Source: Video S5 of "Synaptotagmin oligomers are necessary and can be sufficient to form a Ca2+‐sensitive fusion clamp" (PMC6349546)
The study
The authors use a cell-free system of purified proteins and lipids. Small vesicles mimicking synaptic vesicles carry the v-SNARE VAMP2, with or without the calcium sensor Synaptotagmin1 (Syt1, wild-type or the F349A point mutant). They are added to a suspended lipid bilayer containing t-SNAREs (Syntaxin1/SNAP25), which mimics the plasma membrane and spans micro-fabricated holes 5 µm in diameter.

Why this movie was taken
It belongs to the calcium-addition experiments, here with vesicles carrying VAMP2 and wild-type Syt1. Vesicles interact with the bilayer for about 10 min, free vesicles are washed away, then calcium (1 mM) is added from above. Red is ATTO647N-PE, a fluorescent lipid in the vesicle membrane, imaged from below by confocal microscopy at 37 °C. The bilayer's own NBD label is not evident in this red view. Single panel; printed clock from 0 to 10 s; the stated interval for the assay is 147 ms per frame. No scale bar is visible. The exact moment of calcium arrival relative to the clock is not stated.

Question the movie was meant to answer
Does the vesicle fluorescence change in association with calcium addition, and if so how, when and where?

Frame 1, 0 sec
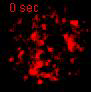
This is a stripped-down synapse: vesicles carrying VAMP2 and the calcium sensor Syt1 sit on a suspended bilayer whose Syntaxin1 and SNAP25 stand in for the release site of the plasma membrane. VAMP2 can zipper with these t-SNAREs into a four-helix bundle that pulls the two membranes together. In other work, Syt1 helps vesicles dock through its C2 domains, which bind acidic lipids and SNAREs, and calcium then drives its C2 loops into the membrane to promote fusion. The experiment asks whether calcium is enough to release vesicles that have already attached.

At clock zero, the vesicles appear to be attached but largely unfused. ATTO647N-PE is held in discrete spots and several larger patches, probably crowded or clustered vesicles, scattered over a roughly round area that is probably one 5 µm hole. The membrane between them is nearly dark. Lipid released by full fusion, or by hemifusion, which joins only the outer leaflets, would diffuse across a fluid membrane this small within seconds, so little has been transferred and retained. Some earlier fusion diluted below detection remains possible. One frame cannot show whether the vesicles are immobile, how far their SNAREs have zippered, or whether calcium has arrived.

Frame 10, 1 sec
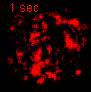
The vesicles stay attached, in place and largely unfused through this first second. The clusters near the lower left, right and upper right of the hole keep their ATTO647N-PE and their positions, and the membrane between them stays dark. No spot can be seen spreading into a halo, and total vesicle signal holds steady, so there is no sign of synchronous fusion yet. Either calcium has not reached the bilayer, or it has not yet triggered these vesicles.

The smaller spots flicker, but they do not wander: averages of the first and second halves of this interval show almost the same pattern. Few detected photons per spot would make stationary vesicles brighten, fade and seem to link with neighbours. Staying put in a fluid, unsupported membrane suggests that something holds these vesicles, perhaps many contacts per vesicle through VAMP2 and Syt1, or crowding. In the same kind of assay, vesicles carrying VAMP2 alone slide about before fusing, whereas Syt1 vesicles with few VAMP2 copies mostly dock immobile and stay clamped [PMC7220375]. The VAMP2 copy number here is not given, so the match is only probable.

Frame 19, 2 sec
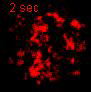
The vesicles remain attached and stationary and show no coordinated fusion. The clusters keep their ATTO647N-PE, the membrane between them stays dark, and total signal changes little, with no halo spreading from a fading spot. Isolated fusion events cannot be excluded at this resolution.

The right-hand cluster seems to thin, split and rejoin, and the strand along the upper edge seems to open. These changes reverse within a frame or two, and the averaged pattern is the same in both halves of the second, so they are better read as photon noise over fixed vesicles than as vesicles jostling sideways.

The attached state therefore combines little or no lateral movement with resistance to fusion. Partly zippered SNAREs held by Syt1 could do both, since Syt1 bridges the membranes and, in other work, assembles into calcium-sensitive rings proposed to keep them apart [PMC5576491]. The movie cannot show that arrangement, or whether calcium has arrived.

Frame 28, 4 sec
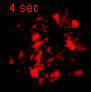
The vesicles are still attached, unfused and in the same places. The left-hand column seems to break at the top and gather lower down, and a patch appears along the bottom edge, but averaging several frames shows both groups where they already were. They are flickering, not regrouping.

The one lasting trend is slow: total ATTO647N-PE signal is now roughly a tenth lower than in the first two seconds. All the larger clusters persist, and no label appears in the membrane between them, so steady bleaching explains this better than fusion. A slow focus shift or loss of a few vesicles could add to it.

There is still no hole-wide response. The clamp-like state is therefore holding, and either calcium has not arrived at an effective concentration or these vesicles have not yet responded to it.

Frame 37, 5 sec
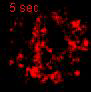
The vesicles hold their places without a clear fusion response until the end of this interval. Their ATTO647N-PE keeps fading slowly, to about three quarters of the starting level. The whole pattern also sits about 0.1 µm lower than at the start, taking the hole as 5 µm wide. Vesicles sliding independently would not all shift together, so the bilayer, stage or focus has probably moved slightly.

The lower-left, right and upper-right clusters persist, and the changing outline of the left column is no greater than earlier flicker.

In the last frame the total jumps by more than a third, well beyond the usual frame-to-frame scatter. The right-hand margin gains most, including a new patch outside the original cluster, while the dark gap between the left and right groups gains nothing. This may be the first response of the system, with vesicles or their lipid newly visible at the rim. One frame cannot show whether it will last, or whether calcium caused it.

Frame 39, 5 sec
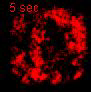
The system departs from its steady attached state for the first time: total ATTO647N-PE signal rises by about 70% in 0.3 s. The gain is strongest at the upper and right-hand margin, where separate groups merge into a nearly continuous band, and then appears at the lower left. The label also reaches further out than before, and the outermost zone's share of the signal nearly doubles.

The original clusters inside the hole are still in place. They do not empty to supply the gain, so vesicles sliding between groups cannot explain it. Calcium-bound Syt1 may be starting to drive fusion at the margin, perhaps with dye brightening as self-quenching is relieved.

Freely released lipid should not stay there, however. At the mobility measured in other pore-spanning bilayers, about 8 µm²/s [PMC4499801], it would cross much of a hole this size within a few tenths of a second, yet the central gap is still dark. Calcium addition could instead have bent the membrane, bringing attached vesicles at or beyond its rim into focus. Both may be happening.

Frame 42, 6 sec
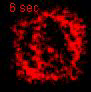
The rise in ATTO647N-PE is sustained, but its growth slows. Over about half a second the total gains only a few per cent more, to about two and a half times its level just before the rise. The left margin and lower right fill in, while the upper-right band keeps its brightness, leaving a broken ring around most of the rim.

The outer boundary moves the opposite way: label that had reached beyond the rim withdraws, so the ring becomes more compact. Lipid spreading outward would not do that. A suspended membrane that is flattening, bowing or moving through focus could, and so could marginal vesicles losing their lipid into the hole.

Inside the rim, the original clusters can still be recognised and the upper-central gap remains almost dark, although the lower middle brightens slightly. So the vesicles at the centre have not yet visibly emptied, and released lipid is not yet mixing across the hole. Calcium-triggered fusion or hemifusion at the margin remains possible, but this stage cannot be separated from a change in membrane shape.

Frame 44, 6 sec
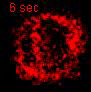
The raised ATTO647N-PE signal persists over the next 0.3 s, although the total dips by about a seventh without spreading into the dark gap. The system has not returned to its earlier level; one low frame could be a small focus change or ordinary scatter.

The upper, right-hand and lower-left groups still hold much of the label, and the left column that seems to break and re-form stays where its vesicles were at the start. These vesicles have probably not emptied completely. Meanwhile the label has retreated to about the same outer limit as the bright rim, so the transient extension beyond it is over.

The lower middle carries a more widespread signal, and a few weak grains appear in the upper-central gap. Thin, spread-out signal is what lipid entering the bilayer through calcium-triggered fusion or hemifusion might first look like, but these grains are only one frame old and focus could produce them.

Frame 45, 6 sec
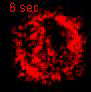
The total ATTO647N-PE signal recovers from its one-frame dip, returning to the level of about half a second earlier, so this is not a new step in the response. The upper-right and right-hand band likewise regains its earlier brightness.

The interior does go a little further: the left-centre and lower middle become brighter than at any earlier time, and the left column opens into a broader network. The lower-left cluster stays bright while its neighbours gain, and free vesicles were washed away, so neither swapping between groups nor new arrivals explain this well. Calcium-bound Syt1 may be driving fusion or hemifusion at more sites, with lipid beginning to reach the bilayer around them. A membrane moving into focus remains an alternative.

The upper-central gap is still dark. As free lipid would be expected to cross it within a few tenths of a second, most of the label is probably still held near its sources or outside this focal plane.

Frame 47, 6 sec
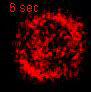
The vesicle label now spreads across the hole, the clearest sign so far that ATTO647N-PE is entering the bilayer. Over about 0.3 s signal in the previously dark upper-central gap more than triples, the right-hand band weakens and breaks up, and the original arrangement of clusters inside the hole begins to dissolve. The total does not rise to match: the label is being redistributed.

Loss of clusters alongside gain in neighbouring dark membrane fits lipid leaving vesicles through fusion or hemifusion, probably driven by calcium-bound Syt1 acting with the SNAREs. The speed also fits: lipid moving at the rate measured in other pore-spanning bilayers [PMC4499801] could cross the gap in this time. Intact vesicles breaking free and dispersing, or the centre of the membrane moving into focus, remain possible.

Sparse photon counts could make even dilute lipid look speckled, so grains need not be vesicles. Mixing is still incomplete: the lower-left and upper-right rims stay bright, perhaps holding unfused vesicles or steeper membrane.

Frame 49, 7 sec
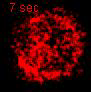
The label continues to occupy the hole's interior, which reaches its brightest level yet as the right-hand rim weakens. ATTO647N-PE first looks fairly even through the centre, then the left-centre brightens in the next frame and nearly joins the lower-left arc, which itself stays bright.

A falling right-hand band with a rising interior fits lipid passing from vesicles at the rim into the bilayer through calcium-promoted fusion or hemifusion. The left-centre brightening is harder to read. More vesicles may be transferring lipid there, perhaps with relief of self-quenching, but it is only one frame old, and noise or part of the membrane moving into focus could produce it.

A patch just right of the upper centre is still dim, though far brighter than before the gap filled. Partial lipid transfer alongside vesicles that have not emptied remains plausible.

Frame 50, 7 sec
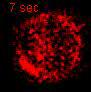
The lower-left arc holds its ATTO647N-PE while the signal elsewhere dims. The left-centre patch that had just brightened falls back, the right-hand rim weakens, and the total drops by about a fifth in one frame. The label does not become measurably more even, and the patch right of the upper centre is unchanged, so this is better read as dimming than as lipid spreading.

A brief brightening followed by dimming is what lipid released by fusion or hemifusion could do, but a single frame cannot distinguish that from noise or a focus shift. Bleaching alone is too slow for so abrupt a drop. The interior nevertheless remains well above its level before the rise, consistent with lipid retained in the bilayer.

The steady arc probably marks crowded vesicles that have kept their lipid, or membrane tilted there, so the response differs from place to place.

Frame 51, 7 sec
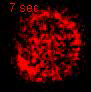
The label spreads more evenly through the middle of the hole, while the rim still holds the most. ATTO647N-PE now fills much of the dark patch right of centre, and the compact spot remaining at left-centre breaks up into its surroundings. This is what continued lipid transfer into a fluid bilayer would look like, probably through fusion or hemifusion promoted by calcium-bound Syt1. Vesicles dispersing across the membrane, or the centre moving into focus, could still give the same pattern.

The upper-right and right-hand rims brighten again as the interior fills, so the centre's gain does not come simply from those groups emptying. The overall weakening I noted last time has reversed, which argues against bleaching or lasting dilution and for flicker or a focus shift. The lower-left arc persists but looks broader and more ragged. It is also no longer the only strong group, so unfused vesicles probably remain at several places around the rim, and mixing is still partial.

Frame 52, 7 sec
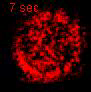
The raised ATTO647N-PE signal persists across the hole at the same total, without becoming more even over this short interval. The patch right of the middle loses part of its last gain but stays well above its earlier level, while the lower middle and lower edge brighten. The lower-left arc stays strong and continues into a thick group along the bottom, making a more complete but still broken ring.

Lipid already mixed into a fluid bilayer would not gather back at the rim by diffusion, and the shift is no larger than recent flicker, so noise or a small focus change explains it best. I read too much progress into the last filling of the centre.

The interior still holds about twice the label it had before the rise, so partial fusion or hemifusion promoted by calcium-bound Syt1 remains plausible. The bright rim need not mean unfused vesicles: a bowed membrane, steeper where it meets the hole's edge, could put more labelled bilayer in each pixel there.

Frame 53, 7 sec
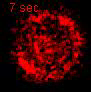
The system holds its raised, uneven state, with no new step in the response. Inside the hole ATTO647N-PE is about as bright and as uneven as one frame earlier: the upper centre thins, a short column shows again at left-centre, and the thick group along the bottom breaks up, all within recent flicker.

The lower-left arc and upper-right group remain compact, close to where clusters sat at the start. That fits crowded vesicles that have kept much of their lipid, although a steeper membrane at the rim could add brightness. The interior grains, in contrast, now bear little relation to the original cluster positions, which fits dilute lipid in the bilayer sampled by few photons. Dispersed intact vesicles could still look alike.

Partial transfer by fusion or hemifusion, probably promoted by calcium-bound Syt1, alongside unfused vesicles remains the likeliest reading.

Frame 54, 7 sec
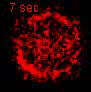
The raised signal persists, slightly weaker overall, and the rim again shows as a nearly complete ring. The upper-right group loses its compact brightness and becomes a thin band, while the lower-left arc stays bright and extends up the left edge and along the bottom.

Brightness along the rim has recurred since the label filled the interior, so it is a property of the system and not one noisy frame. Vesicles that kept their lipid where the bilayer meets the hole's edge could make it, as could labelled membrane seen more steeply there. Lipid that had mixed freely would not move back to the rim by diffusion.

Inside, weak and grainy ATTO647N-PE remains. Lipid transferred by calcium-promoted fusion or hemifusion could look like this at low photon counts, but so could dispersed vesicles. The persistently bright arc still argues against complete mixing.

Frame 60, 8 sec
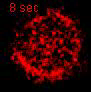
The label stays spread across the hole, but the rise is over. Total ATTO647N-PE signal is now about a sixth below its level between 6 and 7.5 s, while still well above that before the rise. Within this interval it wavers without a clear step. A dimming deepest at the upper left recovers in the next frame, so it was not loss of vesicles.

The interior has lost its memory of the clusters. Grains there rearrange in nearly every frame, whereas the clusters before the rise kept their pattern for five seconds, and by the end the interior no longer resembles the original arrangement. This fits ATTO647N-PE diluted into a fluid bilayer and sampled by few photons, probably after calcium-bound Syt1 promoted fusion or hemifusion. Fast-moving single vesicles could look alike.

The lower-left arc persists, as does a weaker upper-right band. Free lipid would not hold such an asymmetric pattern, so vesicles that kept lipid probably remain there, although a tilted membrane could contribute. The membrane just inside the rim stays relatively dim, so mixing still looks incomplete.

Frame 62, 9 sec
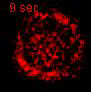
The vesicle label is now declining. Total ATTO647N-PE signal falls by about a fifth over this interval and is some 40% below its peak, continuing the fall since the seventh second. The interior and the lower right lose most of it, which leaves the rim more prominent.

Lipid released by fusion or hemifusion could thin out in this way by spreading into the wider bilayer beyond the hole; in a related assay, fusion shows as a burst and then a sudden drop as lipid diffuses away from the vesicle [PMC7220375]. Bleaching at the rate seen before the rise is too slow to account for this alone. A focus shift could add to the last, abrupt part, and very dilute label may fall below what the display shows, exaggerating the loss.

The lower-left arc and upper-right band remain the strongest sites, consistent with crowded vesicles that kept their lipid, or with a tilted or unevenly bowed bilayer. Partial lipid transfer remains the likelier reading, but complete mixing is not shown.

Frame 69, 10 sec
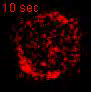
The rise does not last: total ATTO647N-PE signal sinks back to its level at clock zero, roughly half its peak, but the label is not where it began. No bright clusters on dark membrane return inside the hole. Weak grains that change from frame to frame occupy the interior, and the once-dark upper-central gap still carries signal. The system has been lastingly rearranged even though the gain in brightness was transient.

The losses are uneven. The interior falls by nearly half from its peak, while the lower-left arc loses only about a fifth, not much more than bleaching at the earlier rate would remove. Lipid freed by fusion or hemifusion could have diluted out of the hole, leaving the arc as vesicles that kept theirs. A tilted bilayer or a change of focus could also spare the arc.

Overall, a rise after about 5 s, spreading over 6 to 7 s and a fall to 10 s fit partial lipid transfer, probably promoted by calcium-bound Syt1. Without calcium's arrival time or a content marker, the movie alone cannot prove the trigger or show that pores opened.

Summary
VAMP2 on the vesicles can zipper with Syntaxin1 and SNAP25 in the suspended bilayer, pulling the membranes together. In other work, calcium-bound Syt1 inserts its C2 loops into membrane and promotes fusion, and Syt1 can also hold vesicles immobile and unfused until calcium arrives [PMC7220375].

From 0 to about 5.2 s, the vesicles appear attached, stationary and largely unfused. ATTO647N-PE stays in the same spots and clusters on nearly dark membrane, flickering and fading slowly by about a quarter, probably through bleaching. From about 5.3 s the signal rises within about half a second to some two and a half times its level just before, mainly along the rim and slightly beyond it, while the original interior clusters stay recognisable. About a second after the rise begins, those clusters dissolve and label fills the interior, including the dark upper-central gap, with little further gain in total. From about 7.5 to 10 s the total falls back to its starting level. Weak, rapidly changing grains remain inside, and the lower-left arc stays bright.

Partial lipid transfer by fusion or hemifusion, with some vesicles left unfused, fits best. Dispersed vesicles or a bowed membrane remain possible.

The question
The movie answers partly. Vesicle fluorescence does change, in three stages: a sharp rim-centred rise after about 5.2 s, redistribution across the hole at about 6.2 to 7.3 s, and a decline to the starting total by 10 s. The label ends in a different place, not at a higher level. The decline, near 20% per second, is about three times the fading before the rise, so bleaching alone does not explain it; lipid diluting beyond the hole could, and dim label lost to the display may exaggerate it.

Calcium is the probable trigger, but its arrival time is not given and no calcium-free control is shown here. The spread supports lipid transfer without proving it, and a lipid label cannot separate hemifusion from pore opening. In the companion movie with F349A vesicles, clusters also dissolve, but over about 15 s on its clock and into an even disc that lasts for minutes. One movie of each cannot establish that the mutation makes the difference.

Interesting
1. The attached vesicles do not wander before the rise (0 to 5 s), although the bilayer is fluid. They may be held by many Syt1 and SNARE contacts. I am fairly sure that they stay put, less sure why. A single mobile vesicle in the companion F349A movie roams widely at similar image quality. Tracking sparse vesicles with and without Syt1 would test this.

2. The rim brightens about a second before the central gap fills. Lipid with the mobility measured in other pore-spanning bilayers [PMC4499801] should cross the hole in a few tenths of a second, so the first stage is hard to explain by free lipid alone. The membrane may bow, or marginal vesicles may respond first; the brief extension of label beyond the rim hints at movement. I am sure of the order but not the cause. Simultaneous imaging of a calcium dye, bilayer NBD and fast z-sections would separate these.

3. The lower-left arc, near an original cluster, loses only about a fifth of its signal while the interior loses nearly half of its peak. It may hold fusion-resistant vesicles, perhaps short of free t-SNAREs, or a tilted membrane. My confidence is low to moderate, because the brightest pixels are close to saturation. Photobleaching the arc would test whether its lipid exchanges with the bilayer; a content dye would show whether its vesicles had opened pores, and NBD would reveal membrane shape.

